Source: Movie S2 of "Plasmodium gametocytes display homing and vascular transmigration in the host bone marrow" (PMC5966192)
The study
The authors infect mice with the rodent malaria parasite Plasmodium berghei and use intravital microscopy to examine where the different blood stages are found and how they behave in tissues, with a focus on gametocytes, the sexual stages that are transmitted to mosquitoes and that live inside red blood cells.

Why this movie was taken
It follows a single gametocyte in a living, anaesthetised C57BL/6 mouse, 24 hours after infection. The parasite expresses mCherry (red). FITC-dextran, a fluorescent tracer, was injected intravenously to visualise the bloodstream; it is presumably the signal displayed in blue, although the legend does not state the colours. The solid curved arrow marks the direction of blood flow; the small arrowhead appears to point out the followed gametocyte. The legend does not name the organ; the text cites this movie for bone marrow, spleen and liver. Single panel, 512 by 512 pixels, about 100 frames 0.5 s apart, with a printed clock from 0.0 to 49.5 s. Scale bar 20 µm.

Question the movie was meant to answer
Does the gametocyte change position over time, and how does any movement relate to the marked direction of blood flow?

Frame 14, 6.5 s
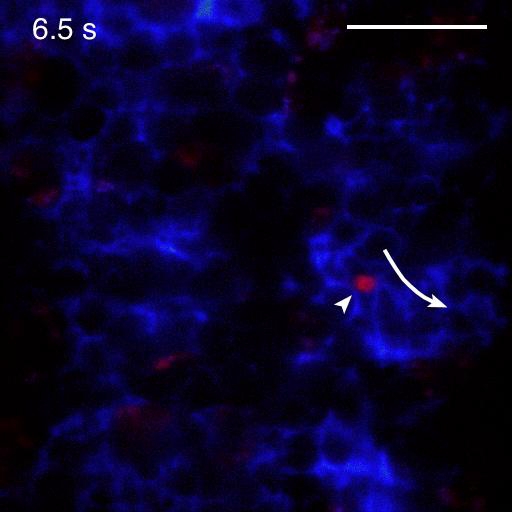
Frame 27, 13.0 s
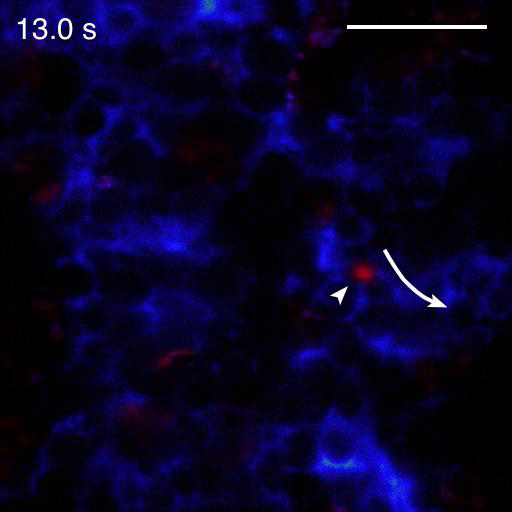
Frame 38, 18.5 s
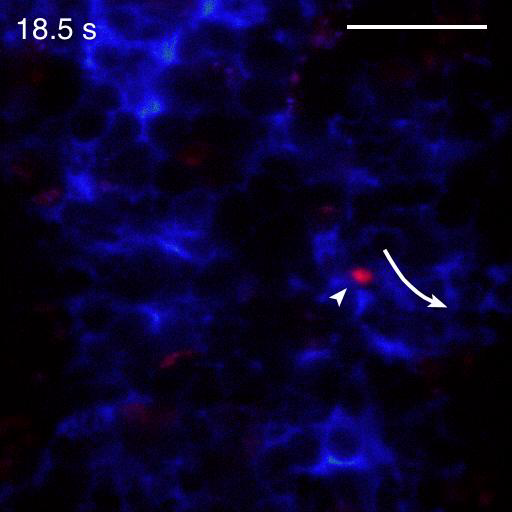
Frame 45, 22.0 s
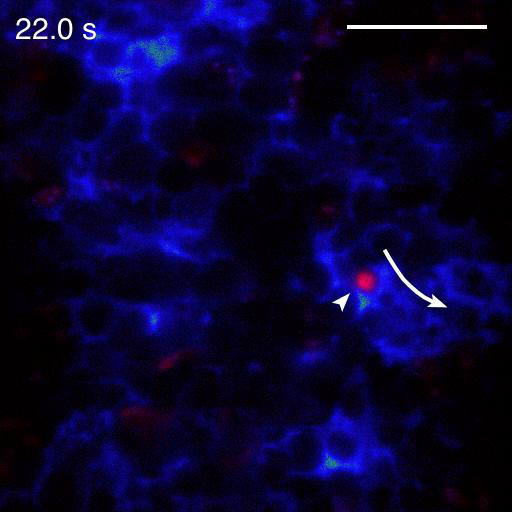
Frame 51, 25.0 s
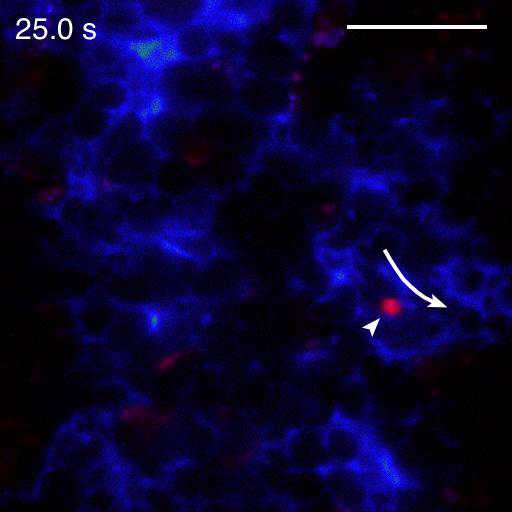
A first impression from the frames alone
The held gametocyte steps about 2 µm against the marked flow, stays there for seconds, then gives it back. Frames show the mCherry body moving upstream mainly at 14.5-15.5 s, holding roughly 2 µm upstream of its start relative to tissue at 16.5-17.5 s, and returning by 22.0 s, while tracer and dark cell profiles beside it keep rearranging. Plasma drag alone cannot push a cell upstream. Inference: the infected cell deforms or grips a wall, a stretched tether recoils, neighbours push it, or a local eddy acts. Active movement by a gametocyte inside its red cell would be the striking reading. The offset is not much larger than the roughly 1 µm rocking, and the peak coincides with dimming, so motility is not shown.

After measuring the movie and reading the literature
Trapped malaria parasite rocks backward before release
One trapped malaria gametocyte rocked backward by a bit over 1 micrometre several times, the last time furthest, before being carried off; the authors already call this movie movement against the blood flow, and nothing here shows that the parasite moved itself.

In this movie one gametocyte, a malaria sexual stage inside a red cell, is held at the mouth of a channel for about 23 s and then carried away. The first reader saw it step back against the marked flow near 15 s.

What could not be tested comes first. Calling this movement against the flow requires knowing the flow at that moment, and tracer turnover, the only proxy available, failed its control: on clean frame pairs it did not separate release from holding. I therefore cannot say whether blood beside the cell was moving or stalled during the step. Membrane, vessel wall, depth and uninfected cells were not measured either, and the arrow is the authors' annotation.

The displacement itself is real. Registered to stationary landmarks, the cell goes from +0.3 µm at 14 s to -1.7 µm at 15.5 s along its later exit path, then eases back by 19 s. Other landmarks fall by at most 0.54 µm; the largest of these is the patch beside the cell. The extreme coincides with one of the tissue jolts that recur every five or six frames and dim the parasite. Clean frames give about 1.3 µm. Earlier jolts gave no such offset.

The step is not singular. Falls over 1 µm occur three times in the 23 s hold, or twice if a jolt-adjacent frame is dropped; one earlier fall is just as large. Only the position reached is new, and once the slow upstream creep is removed only one of three clean frames lies beyond the earlier range. This looks like rocking of a trapped cell, deepest on the last swing. The spot also sharpened and brightened, suggesting a turn or depth change.

The cause is open. Passive rocking is my preferred reading, at about 60%. Against it, neighbouring tracer structures hardly moved, so no push was seen. A recoiling tether is possible. Active movement has no positive evidence here, though it is not refuted. Channel tracer was low around the step and rose as the cell left, which hints that plasma arriving freed it.

The paper already titles this movie as a gametocyte moving against, and resisting, the flow, and the fig. S4 legend repeats this. Figs 4, 5, S4 and S5 show no track of this cell, and its velocities are unsigned. The text leaves passive movement open. None of four other movies permits a flow-referenced repeat.

What remains is a measured qualification, from one cell, of a claim already in print.

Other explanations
1. Breathing or focus artefact as the main cause (15%). For: extreme in a dim, jolted frame; brightness and focus change; one of three earlier falls starts beside a jolt. Against: offset persists in clean frames 34-36 and exceeds landmark scatter; earlier jolts gave no such offset.

2. Stretched adhesion or membrane tether, or deformed host cell, recoiling (12%). For: held for about 23 s, eases back over seconds, neighbours do not move with it. Against: no host membrane or tether is labelled, and a fall in drag was not shown.

3. Brief local backflow or eddy (8%). For: a dark channel profile shifts by -0.4 to -1.0 µm in some pairs. Against: adjacent structures do not; tracking incoherent.

4. Active movement by the gametocyte in its red cell (5%). For: the paper reports reduced marrow extravasation after cytochalasin D; the neighbours' stillness does not exclude it. Against: 1 cell, no inhibitor or uninfected-cell control here, and the authors leave passive movement open. Untested, not refuted.

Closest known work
PMC5966192, the source paper, is the nearest and the only paper opened: same cell, same movie, upstream movement already claimed. Left as new: only a motion-corrected size (about 1.3 µm on clean frames), its repetition, and its failure to stay.
Not opened, known from titles and openings only: PMC13681361 and PMC13334891 (capillary stalling in brain); PMC7066226 (P. falciparum infected cells roll or bind stationary under flow in vitro); PMC7187339 and PMC6037484 (intravital motion artefacts).
My title and abstract searches found no other report of a gametocyte stepping upstream.

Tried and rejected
- Near-stall claim in my first report: withdrawn, because the tracer proxy did not separate release from hold on clean pairs. Using all pairs, the channel did differ (0.56 against 0.74, p=0.03), but stationary tissue also differed slightly the other way (0.97 against 0.94, p=0.02).
- Claim that the 29-34 step is the largest fall: narrowed, since 13-19 is equal.
- First centroid window clipped the cell; redone.
- Landmark at (385,240) dropped; locked to the printed arrow.
- First S8/S5 control was invalid and was redone against green tissue.
- First decorrelation script gave no output; rerun at half resolution.
- Automatic S4 tracking jumps between bodies, so it is not used for numbers.
- Bulk backflow: not demonstrated.

